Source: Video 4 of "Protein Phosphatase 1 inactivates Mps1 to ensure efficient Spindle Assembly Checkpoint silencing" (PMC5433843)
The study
The authors use cultured Drosophila S2 cells to ask how the spindle assembly checkpoint is switched off, looking at the phosphatase PP1-87B and the kinase Mps1. One part compares spindle microtubule turnover in control cells and cells depleted of PP1-87B.

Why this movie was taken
It is the control (not depleted) example of inducible speckle imaging. Cells express GFP-α-Tubulin (green, microtubules) and CID-mCherry (red, CID being the paper's kinetochore reference). A speckled laser pulse of about 200 to 500 ms bleaches a pattern of bright and dark spots into the GFP, and the contrast of that pattern is then followed in a rectangular area enclosing the spindle. Single panel; the cell of interest is in metaphase, with other cells in the field. The interval between frames is variable and is given only in a source data file; no clock or scale bar is printed. The frames carry no label, so the control identity rests on the caption and file order.

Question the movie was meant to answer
How does the imprinted GFP-α-Tubulin pattern in a control metaphase spindle behave over time?

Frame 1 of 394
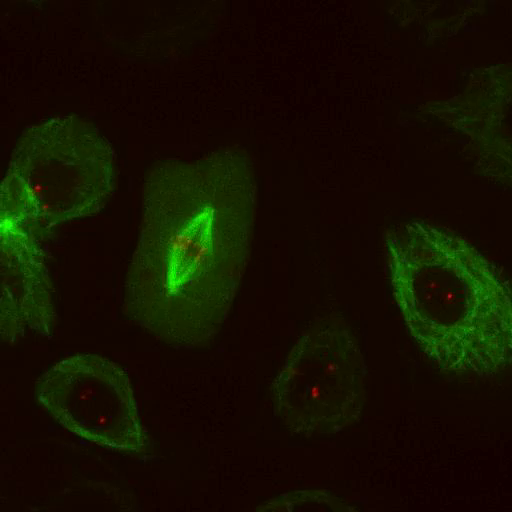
The central cell has committed its microtubules to a bipolar metaphase spindle: GFP-α-Tubulin is concentrated in bundles that converge on two focused poles, while a hazy, even signal fills the rest of the cytoplasm, probably mostly unpolymerised tubulin. CID-mCherry, marking centromeric chromatin beneath the kinetochores, lies in a band across the spindle's middle, as expected of aligned chromosomes. The neighbours are in interphase, with microtubule networks around dark nuclei that exclude tubulin and hold a few clustered CID spots.

This steady shape hides constant exchange. In metaphase spindles generally, non-kinetochore microtubules grow and collapse within tens of seconds, while kinetochore fibres, stabilised by attachment, last for minutes. In S2 cells the fibres also flux, adding tubulin at kinetochores and losing it near the poles. Phosphatases such as PP1 oppose kinases that destabilise attachments, so turnover is a reasonable readout of PP1-87B function.

The speckled pulse will mark tubulin in place. Turnover should erase the pattern as bleached and unbleached subunits mix through the soluble pool, whereas flux would carry surviving marks poleward. Here the tubulin signal runs continuously along the bundles with no imprinted pattern, so this appears to be the spindle before bleaching, the baseline for what follows.

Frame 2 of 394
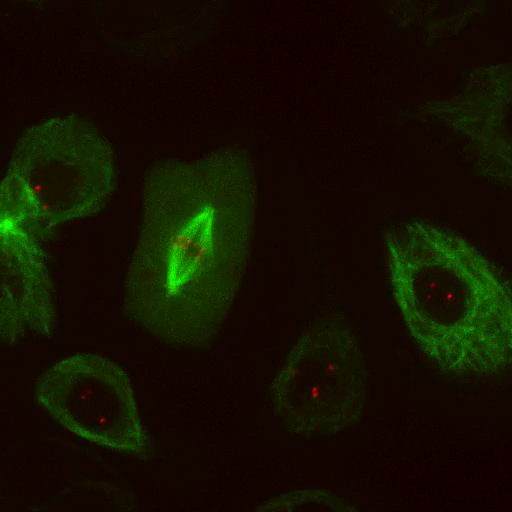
The metaphase spindle cannot be seen to hold or change here, because this frame repeats the image of the first one: the same exposure is shown again, so it adds no new time point. GFP-α-Tubulin still runs unbroken along the bundles toward both poles and the CID-mCherry band still crosses the middle, which simply restates that no speckle pattern has been imprinted yet.

Even a truly later image of this spindle would say little about its microtubules. With every subunit equally fluorescent, a tubulin dimer that leaves a microtubule and the one that replaces it look the same, so exchange and flux inside the bundles stay hidden at steady state. That is why the experiment needs a bleached mark. There is thus one baseline image, and it gives the starting length and layout of the spindle but not whether the spindle was drifting or turning before the pulse.

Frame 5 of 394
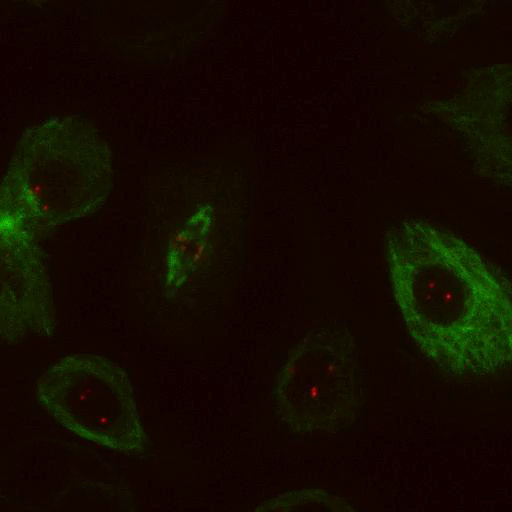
The speckled pulse has marked the spindle. GFP-α-Tubulin, continuous along the bundles before, is now broken into bright stretches and dark gaps, with one pole tip almost dark. The microtubules themselves have most likely stayed intact: the spindle keeps its length and the CID-mCherry band stays at its middle. Depolymerisation should also have brightened the cytoplasm with released tubulin, but the cytoplasm has darkened instead.

That darkening, across nearly the whole cell, separates two tubulin populations. Free dimers probably diffuse micrometres during a pulse of this length, so they pass through the bleaching spots and mix, leaving no pattern. Polymerised dimers are held in the lattice and keep it. Because the soluble pool is now mostly non-fluorescent, newly added subunits should be largely dark at first, so turnover should erase the pattern mainly by dimming the surviving bright stretches. The distant interphase neighbours keep most of their signal, so the loss is concentrated in the targeted cell.

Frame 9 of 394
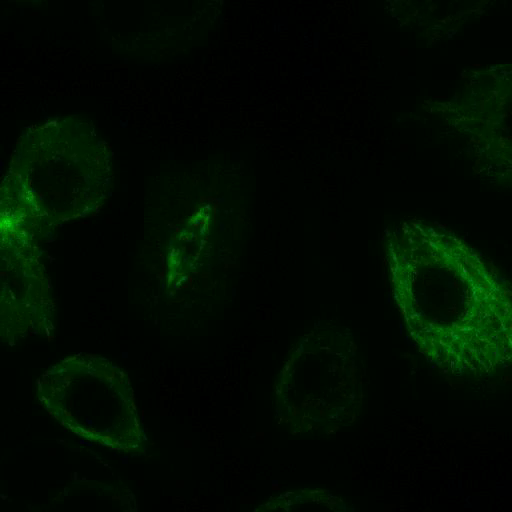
The marked spindle still holds its imprint. GFP-α-Tubulin remains in much the same bright stretches and dark gaps, with the bright bundles still leading toward both poles and the bleached pole tip still dark. Most of the labelled tubulin in those stretches has therefore stayed in the lattice, since free dimers would already have mixed. Over so few frames, with their spacing unknown, neither turnover nor poleward flux can be read: the bright stretches have not clearly moved, and any softening of the gaps is too slight to call.

The spindle also keeps its length and its focused poles, so the cell has probably not entered anaphase. Chromosome alignment can no longer be checked directly, because CID-mCherry vanishes from every cell at once, including the interphase nuclei. That points to the channel no longer being recorded rather than to centromeres losing CID.

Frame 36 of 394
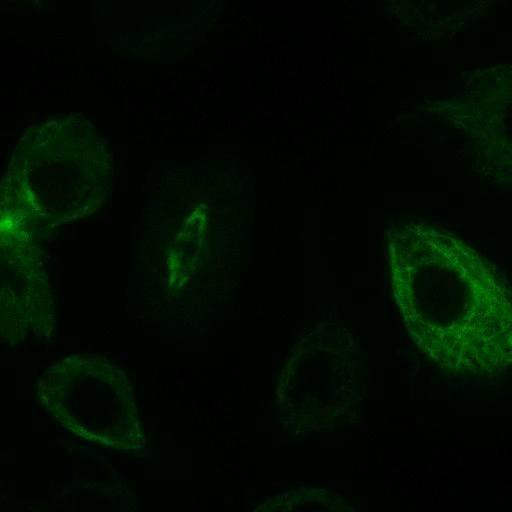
The spindle is now erasing its imprint, but most of it is still there: roughly two thirds of the pattern's contrast remains. GFP-α-Tubulin along the bundles still shows the same bright stretches and bleached gaps, only softer, and the bleached pole tip is still dim. The fading is gradual rather than a single step, and both poles persist at a nearly constant distance, so exchange inside a standing structure explains it better than collapse or anaphase.

I expected erasure mainly by dimming. The brightest stretches have dimmed by about a twentieth, yet the spindle's total signal has hardly fallen, so fluorescence must also be entering the gaps. The soluble pool may therefore have kept more fluorescent tubulin than I assumed. The brightest interphase neighbour stays equally bright, which argues against imaging loss as the cause.

The spindle has also turned within the cell by about four to five degrees as one body, probably through astral or cortical forces that cannot be seen here. Any poleward movement of marks has to be judged relative to the turning poles, and over these few images it is small.

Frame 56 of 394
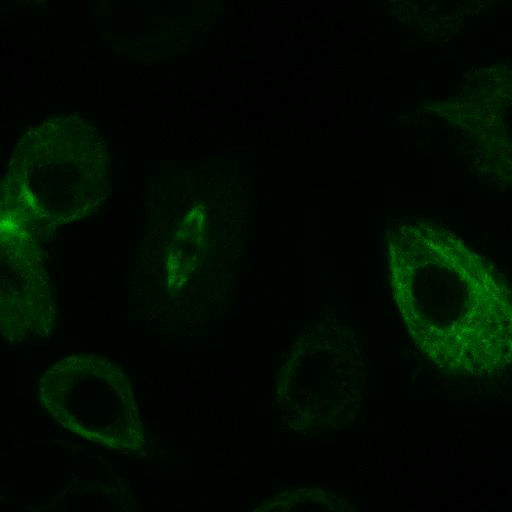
The metaphase spindle goes on losing its imprint at about the same pace per frame as before, and a little over half of the contrast remains. GFP-α-Tubulin is still brighter in the stretches the pulse spared, notably a short one beside the main bundle near the bleached pole and a patch next to the chromosomes in the opposite half. The bleached pole tip is filling in.

Two changes mark this as exchange rather than imaging loss. The bright stretches dim a little further while the brightest interphase neighbour does not, and the cytoplasm of the mitotic cell brightens slightly. This is what is expected if fluorescent subunits leave the lattice, enter the soluble pool and are partly reused in the bleached gaps.

No separate fast and slow phase can be told apart in the fading. Short-lived microtubules and kinetochore fibres probably lose the pattern at different rates, but unequal frame spacing could hide or create phases. The spindle keeps its pole spacing and turns by only another degree or so, with no sign of anaphase.

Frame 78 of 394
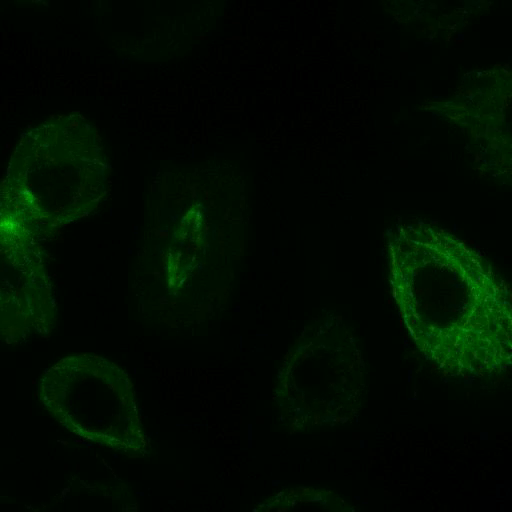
The metaphase spindle keeps exchanging its tubulin: about four tenths of the imprint's contrast is left, and its marks have crept toward the poles. Relative to each pole, the bleached gaps in both halves have moved poleward since the early post-bleach images, by roughly 5 to 10% of a half-spindle, while the poles keep nearly the same distance. Opposite movement in the two halves of a spindle of steady length is what poleward flux would produce, with subunits added at kinetochores and lost near the poles. The shift is small and the marks are blurring, so a change of tilt in depth could contribute.

Fading is much more obvious than movement. The brightest GFP-α-Tubulin stretches have dimmed by about an eighth since the pulse and the mitotic cytoplasm has brightened by about a sixth, while the brightest interphase neighbour is unchanged. Bound fluorescent tubulin is therefore passing into the soluble pool. The spindle has also turned another two to three degrees in the same direction.

That interphase neighbour shows its own microtubule dynamics: its long bundle beside the nucleus becomes more curved and distinct, and fine microtubules at the cell edge change arrangement through growth, shrinkage or sliding.

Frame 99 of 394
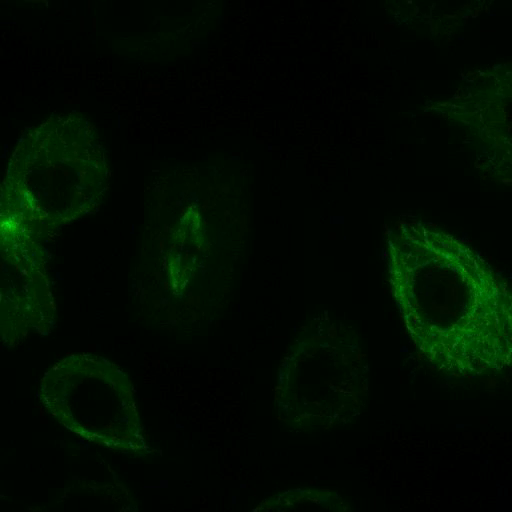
The metaphase spindle is losing its imposed pattern and regaining its own symmetry. GFP-α-Tubulin now lies in two matching halves, each with bundles converging on a pole and a dim zone across the equator, and the previously bleached pole tip has filled in. Under a third of the imprint's contrast remains, and the layout resembles the spindle before the pulse more closely than it did just after it.

This symmetry is spindle anatomy: kinetochore fibres end on either side of the chromosomes, so tubulin should be sparser at the plate, whereas a random speckle pattern need not mirror itself. Flux could add to the dim zone by inserting less fluorescent subunits at kinetochores, but a small focus change would look similar. Without CID-mCherry, early chromatid separation cannot be strictly excluded, though neither pole separation nor clear fibre shortening supports it.

The spindle has also turned several more degrees as a unit, to about 13 degrees from its axis just after the pulse.

The brightest interphase neighbour keeps rearranging: its long bundle beside the nucleus changes course and separates into strands, while the overall array persists.

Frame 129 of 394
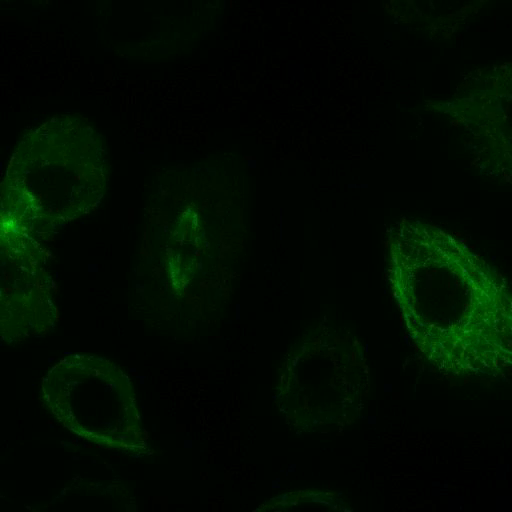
The metaphase spindle keeps its architecture while the last of its imprint fades, to under a fifth of the original contrast. The dim equatorial zone neither widens nor fills in, and the GFP-α-Tubulin bundles in each half keep their length, so the spindle is not in anaphase A, where the fibres should shorten. A zone this stable also fits chromosome anatomy better than a passing focus change. The axis turns by only another one or two degrees, so the turning is slowing.

Each half keeps one stronger bundle, on opposite sides toward the two poles. With so little imprint left, this unevenness is now more likely to come from thicker fibres, or those best in focus, than from surviving marks. The marks that remain are too faint to follow toward a pole.

The brightest interphase neighbour remains dynamic: strands beside its nucleus spread and shift course, and small gaps open between bundles along one edge, probably through sliding or bending as well as growth and shrinkage.

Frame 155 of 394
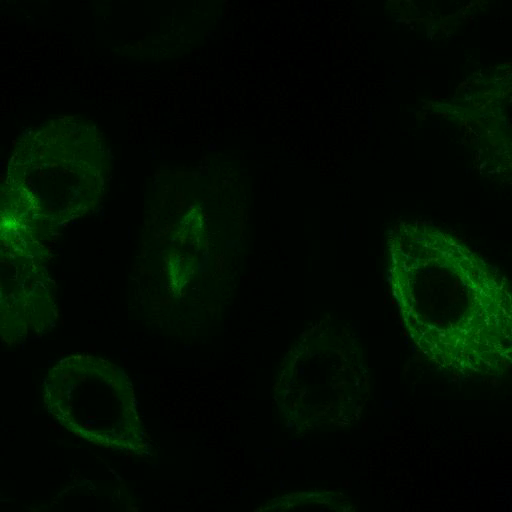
The metaphase spindle reverses its slow turning while keeping its architecture. One pole swings sideways by a few degrees, back toward the spindle's orientation just after the pulse, and the other moves less. Pole-to-pole distance changes little, and any slight gain could come from a pole tilting into focus. A reversal suggests that opposing forces act on the spindle, probably astral microtubules and cortical motors on different sides, though neither can be seen here.

Each half shows GFP-α-Tubulin strands spreading from a sharper pole like a V toward the equator, as expected of kinetochore fibres gathered at one pole. The dim equatorial zone does not widen progressively and the fibres do not shorten, so anaphase still finds no support.

The stronger bundle in each half stays on its own side as the spindle turns, so this unevenness belongs to the spindle. Only a small part of the imprint is left, so thickness is the likelier explanation, and remaining marks are too faint to read flux. Interphase neighbours keep remodelling fine microtubules inside lasting arrays.

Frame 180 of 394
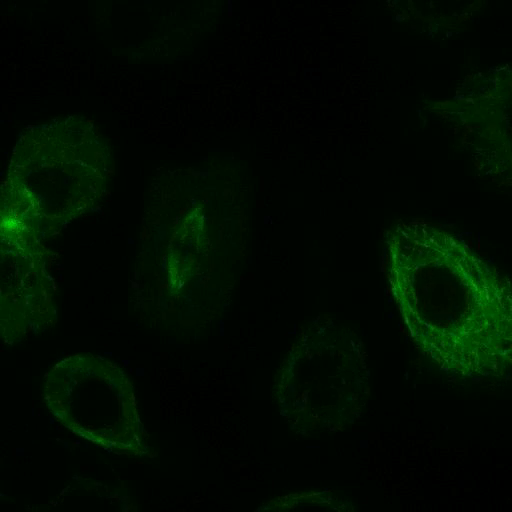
The metaphase spindle keeps its poles and length, and the turning has nearly stopped, with the axis close to where it was. What changes is how the fibres are displayed. GFP-α-Tubulin now lies more along the two flanks and less inside, and faint strands along the flanks partly bridge the equator, leaving a dim core between them. This is probably a slightly different focal plane or a small roll of the spindle. Individual bundles could also have shifted or exchanged tubulin.

The bridging tempers my earlier reading: the dim equator is not purely fixed chromosome anatomy but depends partly on which fibres lie in view. It also gives no support to anaphase, since the halves are not drawing apart. The stronger flank bundles stay on their own sides without moving poleward, so flux and leftover imprint remain unresolved.

The brightest interphase neighbour continues remodelling: strands near its tapered end separate and a bundle beside its nucleus becomes more distinct, while the array persists.

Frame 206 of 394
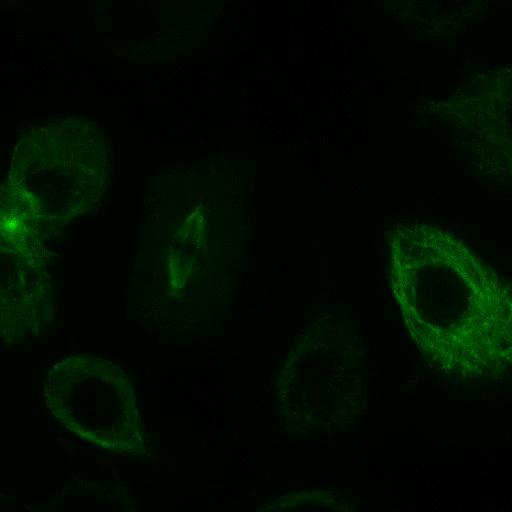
The metaphase spindle keeps its poles, length and tilt, so the slow turning has stopped for now. GFP-α-Tubulin again shows two V-shaped halves facing each other across a dim equator: inner strands are easier to see in each half, and the faint flank bridges noted last time have weakened. Because the display reverses while the overall architecture holds, a small roll or focus shift explains both changes better than lasting loss or growth of fibres. The halves have not moved apart or shortened, so the cell still appears to be held in metaphase.

The stronger bundle in each half has not advanced poleward. Subunits could still be exchanging or fluxing through these bundles, but with little recognisable imprint left, that traffic is again hidden, much as it was before bleaching.

The brightest interphase neighbour keeps adjusting bundles near its tapered end and around its nucleus, so microtubule remodelling continues there inside a lasting array.

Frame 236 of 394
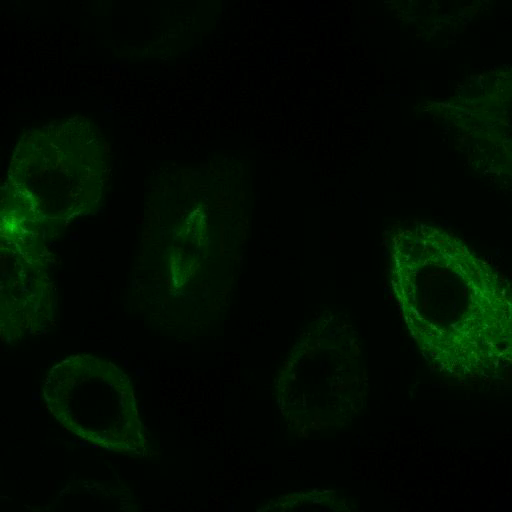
The metaphase spindle keeps its architecture again. The two GFP-α-Tubulin V's still face each other across a dim equator, the poles stay the same distance apart, the tilt holds, and the halves neither shorten nor separate, so the cell still shows no sign of anaphase.

The stronger bundle in each half stays on its own flank and has dimmed slightly, mostly near one pole. This is not a clean sign of turnover, because the unbleached interphase neighbours also dim a little and their fine microtubules blur, which points to imaging loss or focus. Subunit exchange probably continues, but it no longer changes the pattern visibly.

In the brightest interphase neighbour, strands near the tapered end shift and a small tubulin-free spot far from that end becomes clearer. The spot is possibly a vacuole or other organelle that microtubules pass around.

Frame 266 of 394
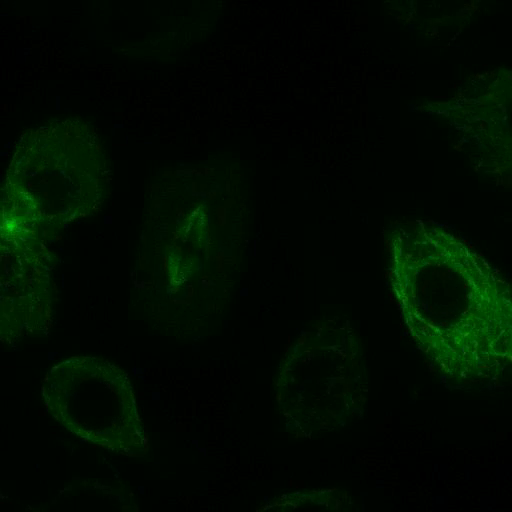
The metaphase spindle remains in its steady state. Its two GFP-α-Tubulin halves still face each other across a dim equator, pole-to-pole distance barely changes and the halves do not shorten, so there is still no sign of anaphase. The axis turns by about two degrees. The stronger bundle in the half nearer the once-bleached pole looks a little broader and its pole blunter, but such small changes fit focus or a slight roll better than loss of fibres. No recognisable mark is left to follow, so continuing exchange or flux stays hidden.

The brightest interphase neighbour changes more. Near its tapered end, the dense meshwork gradually opens into separate bundles with darker gaps between them, probably through sliding, bundling and turnover of fine microtubules. The small tubulin-free spot gives way to a broader, paler pocket, while the short bundle already running along its edge lengthens and straightens. That fits a vesicle or vacuole moving partly out of focus with microtubules still bordering it. This array remodels visibly while the spindle keeps its form.

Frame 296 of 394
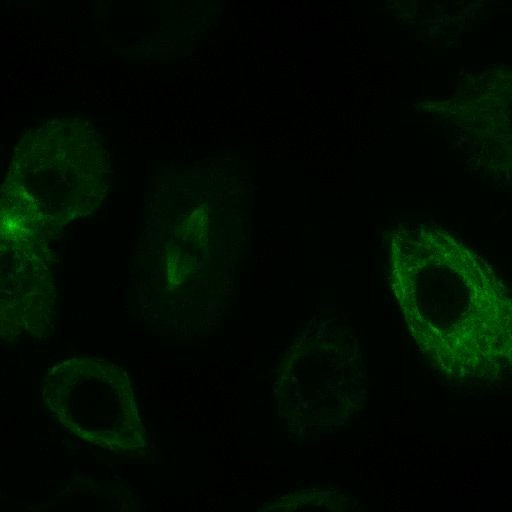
The metaphase spindle stays in its steady state. Its two GFP-α-Tubulin halves still converge on separate poles across a dim equator, and they neither shorten nor draw apart, so there is still no sign of anaphase. The axis turns on by two to three degrees in the same direction as in the last interval. The half toward the other pole looks fuller and less clearly split into strands. Since fine microtubules in the interphase neighbours soften too, focus is a likelier cause than new fibres. The stronger flank bundles keep their places, and exchange and flux remain unreadable.

In the brightest interphase neighbour, the straight bundle near the cell's far side stays sharp for most of this interval and looks weaker only in the last image, where the surrounding microtubules blur as well. That is more likely a focus change than depolymerisation. Bundles along the nucleus and at the tapered end last too, so the array's main tracks endure while finer microtubules shift.

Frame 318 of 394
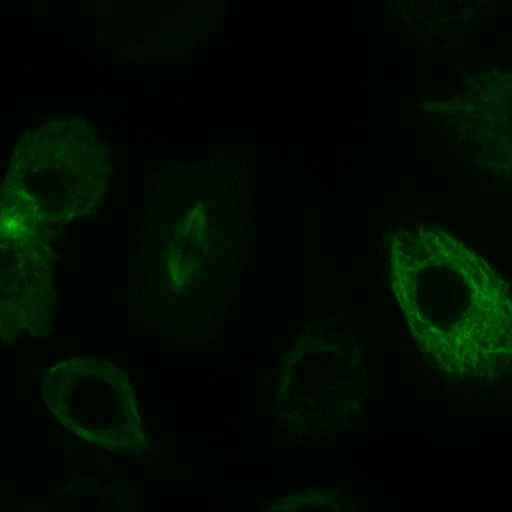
The metaphase spindle turns gradually by several degrees, reversing its last direction, while keeping its architecture. Both poles shift sideways in opposite directions, yet the distance between them hardly changes and the GFP-α-Tubulin halves still face each other across a dim equator. The spindle is therefore moving as one body, with no sign of anaphase. Probably weak astral or cortical forces rotate it, though neither is visible here. Each half resolves again into separate strands, which fits a slight roll or focus shift better than loss of fibres. The stronger flank bundles turn with the spindle and carry no recognisable mark, so exchange and flux stay hidden.

In the brightest interphase neighbour, the straight bundle near the cell's far side is distinct again from the first images of the interval and then persists, with a pale tubulin-poor pocket beside it. Its quick return in the same place shows that its weakening at the last frame was a brief loss of focus or display, not lasting disassembly.

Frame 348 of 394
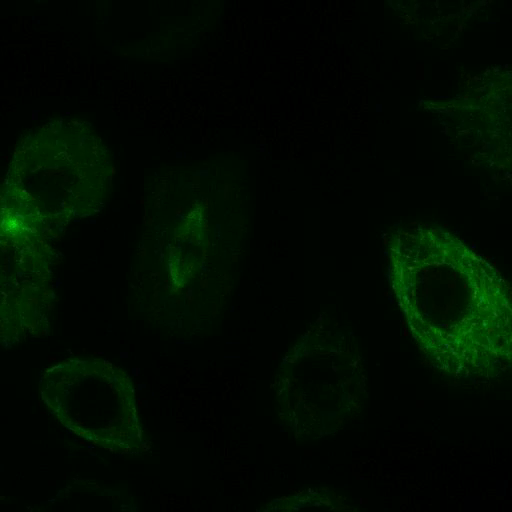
The metaphase spindle stops turning and returns to its steady state. Its poles, length and tilt hold, and the two GFP-α-Tubulin halves still face each other across a dim equator without shortening or separating, so anaphase again finds no support. Brightness of the spindle and of its interphase neighbours hardly changes. The stronger flank bundles stay put. Exchange and flux probably continue, but with little recognisable imprint left they cannot be read.

In the brightest interphase neighbour, the straight bundle near the cell's far side lasts through about half of the interval, then shortens, slants and becomes fainter. The pale tubulin-poor pocket beside it contracts into a darker, sharper spot over the same images. A vesicle or vacuole coming into focus while the bundle bends or moves out of the plane would look like this, though partial depolymerisation of the bundle remains possible. The tracks around the nucleus persist while finer strands shift.

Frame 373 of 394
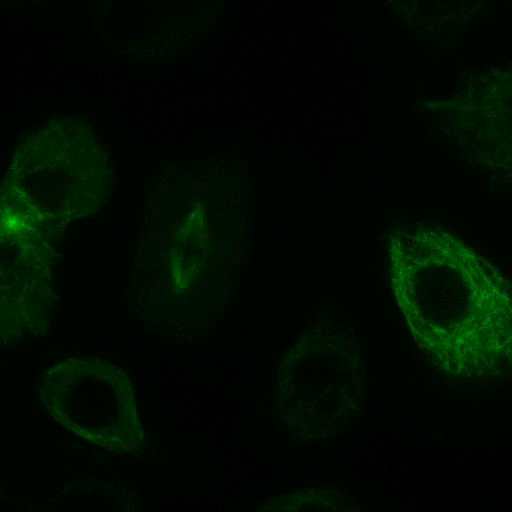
The metaphase spindle keeps its architecture, while one pole shifts slightly sideways and the axis turns by at most a few degrees. GFP-α-Tubulin again lies more along the flanks, with faint strands partly bridging the equator around a dim core. This display came and went before, so a small roll or focus shift remains likelier than new fibres. The halves neither shorten nor clearly draw apart, giving no sign of anaphase. The stronger flank bundles keep their sides, and with no recognisable speckle left to follow, exchange and flux stay unreadable.

In the brightest interphase neighbour, a gap opens early between bundles along the outer edge and then lasts, lengthening as the bundles stand apart. Sliding, bending or a passing organelle could separate them. The small tubulin-free spot persists for most of the interval and then fades, again consistent with a vesicle or vacuole leaving the focal plane. The array around the nucleus endures while its finer strands rearrange.

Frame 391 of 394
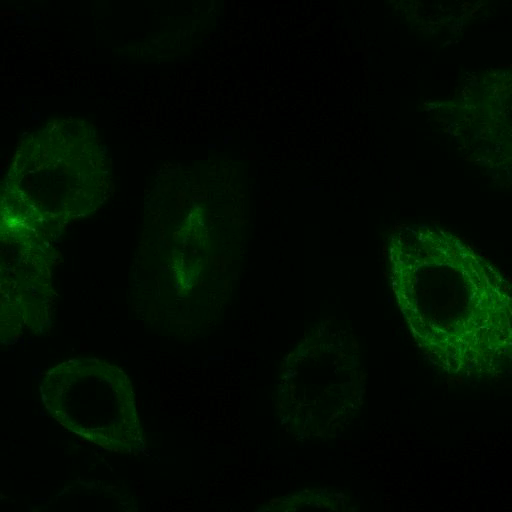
The metaphase spindle ends this interval as it has persisted since the imprint faded: steady in form, though not necessarily in its subunits. The axis turns on by another four degrees or so in the same direction as in the last interval, while pole-to-pole distance is nearly unchanged. The flank bridges weaken and GFP-α-Tubulin again forms two V-shaped halves across a dim equator. This is the same reversible change of display as before, so it does not suggest anaphase.

Across the movie, the speckle faded gradually, halving by about frame 60 and becoming indistinguishable from the spindle's own layout by about frame 200, while spindle length and poles held. Over the same images the bright stretches dimmed and the mitotic cytoplasm brightened, as expected if bound tubulin is replaced within a standing structure. The brighter flank bundles outlast the imprint and are therefore probably thicker fibres. Early gaps crept slightly poleward, as flux would move them, but without frame times neither turnover nor flux has a rate.

In the brightest interphase neighbour, the gap along the outer edge becomes less distinct, while a tubulin-poor pocket near the tapered end becomes clearer, so the array's tracks still rearrange locally.

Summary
A metaphase spindle keeps its form while its tubulin is exchanged. GFP-α-Tubulin first runs unbroken along a bipolar spindle with CID-mCherry across its middle (frames 1–4, one repeated image). By frame 5 the speckled pulse has broken the bundles into bright stretches and dark gaps and darkened the cytoplasm evenly to about a fifth, because free dimers mix while lattice-bound ones hold the mark. The imprint then fades gradually in a standing spindle: about 95% of its contrast remains at frame 9, 70% at frame 36, 55% at frame 56, 40% at frame 78, 30% at frame 99 and under 20% at frame 129, and it cannot be told from the spindle's own layout after about frame 200. Meanwhile the brightest stretches dim and the mitotic cytoplasm brightens by about a sixth to a fifth by frame 99, while the brightest interphase neighbour hardly changes, so bound fluorescent tubulin passes into the soluble pool. Early bleached gaps in both halves creep poleward by roughly 5–10% of a half-spindle by frame 78. The two V-shaped halves across a dim equator emerge as the imprint fades. The spindle turns as one body by about 14 degrees up to about frame 130, back by about 11 degrees by frame 296, and again in the first direction to the end, without evident anaphase, although CID is not recorded from frame 9. Interphase neighbours remodel throughout. The file repeats each image about four times (92 distinct images) and true intervals are unknown, so times are frame numbers only.

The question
The imprinted pattern fades smoothly within a spindle that stays standing, losing half its contrast by about frame 60. The loss of signal from bright stretches and its gain in the cytoplasm, with a stable neighbour, make tubulin turnover the best explanation. The decay against frame number is described by a single exponential with a constant of about 80 frames; no separate fast and slow phase is evident, and because the real intervals vary this is not a half-life. A small poleward creep of the gaps fits flux and would itself blur the pattern somewhat. In other S2 cells, metaphase bleach recovery has half-times of about 11–17 s and speckles flux at about 0.05 µm/s (PMC3080273), while another study found about 0.9 µm/min (PMC5448806). One control cell cannot show what PP1-87B does.

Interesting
First, the brighter bundles on opposite flanks toward the two poles persist to frame 391, long after the imprint is gone, and a similar lopsidedness is hinted at in frame 1. The late layout also matches the pre-bleach spindle better than the freshly bleached one does, so late contrast is probably fibre thickness rather than imprint (fairly sure). Raw contrast in a box around the spindle would therefore level off above zero; repeating with an unbleached spindle would give that floor.

Second, the spindle swings back and forth by 10 degrees or more as one body. Cortical dynein pulling on astral microtubules might do this, but cell or focus shifts could contribute (low confidence on cause). Three-dimensional tracking with and without dynein or Mud depletion would test it, and contrast should be measured in a frame that turns with the spindle.

Third, bleached gaps move poleward in both halves while spindle length holds (moderately sure, since the shift is small and depth tilt could add to it). Knowing the frame times, or bleaching a single bar across each half-spindle, would turn this into a flux rate and show how much of the fading is movement rather than exchange.

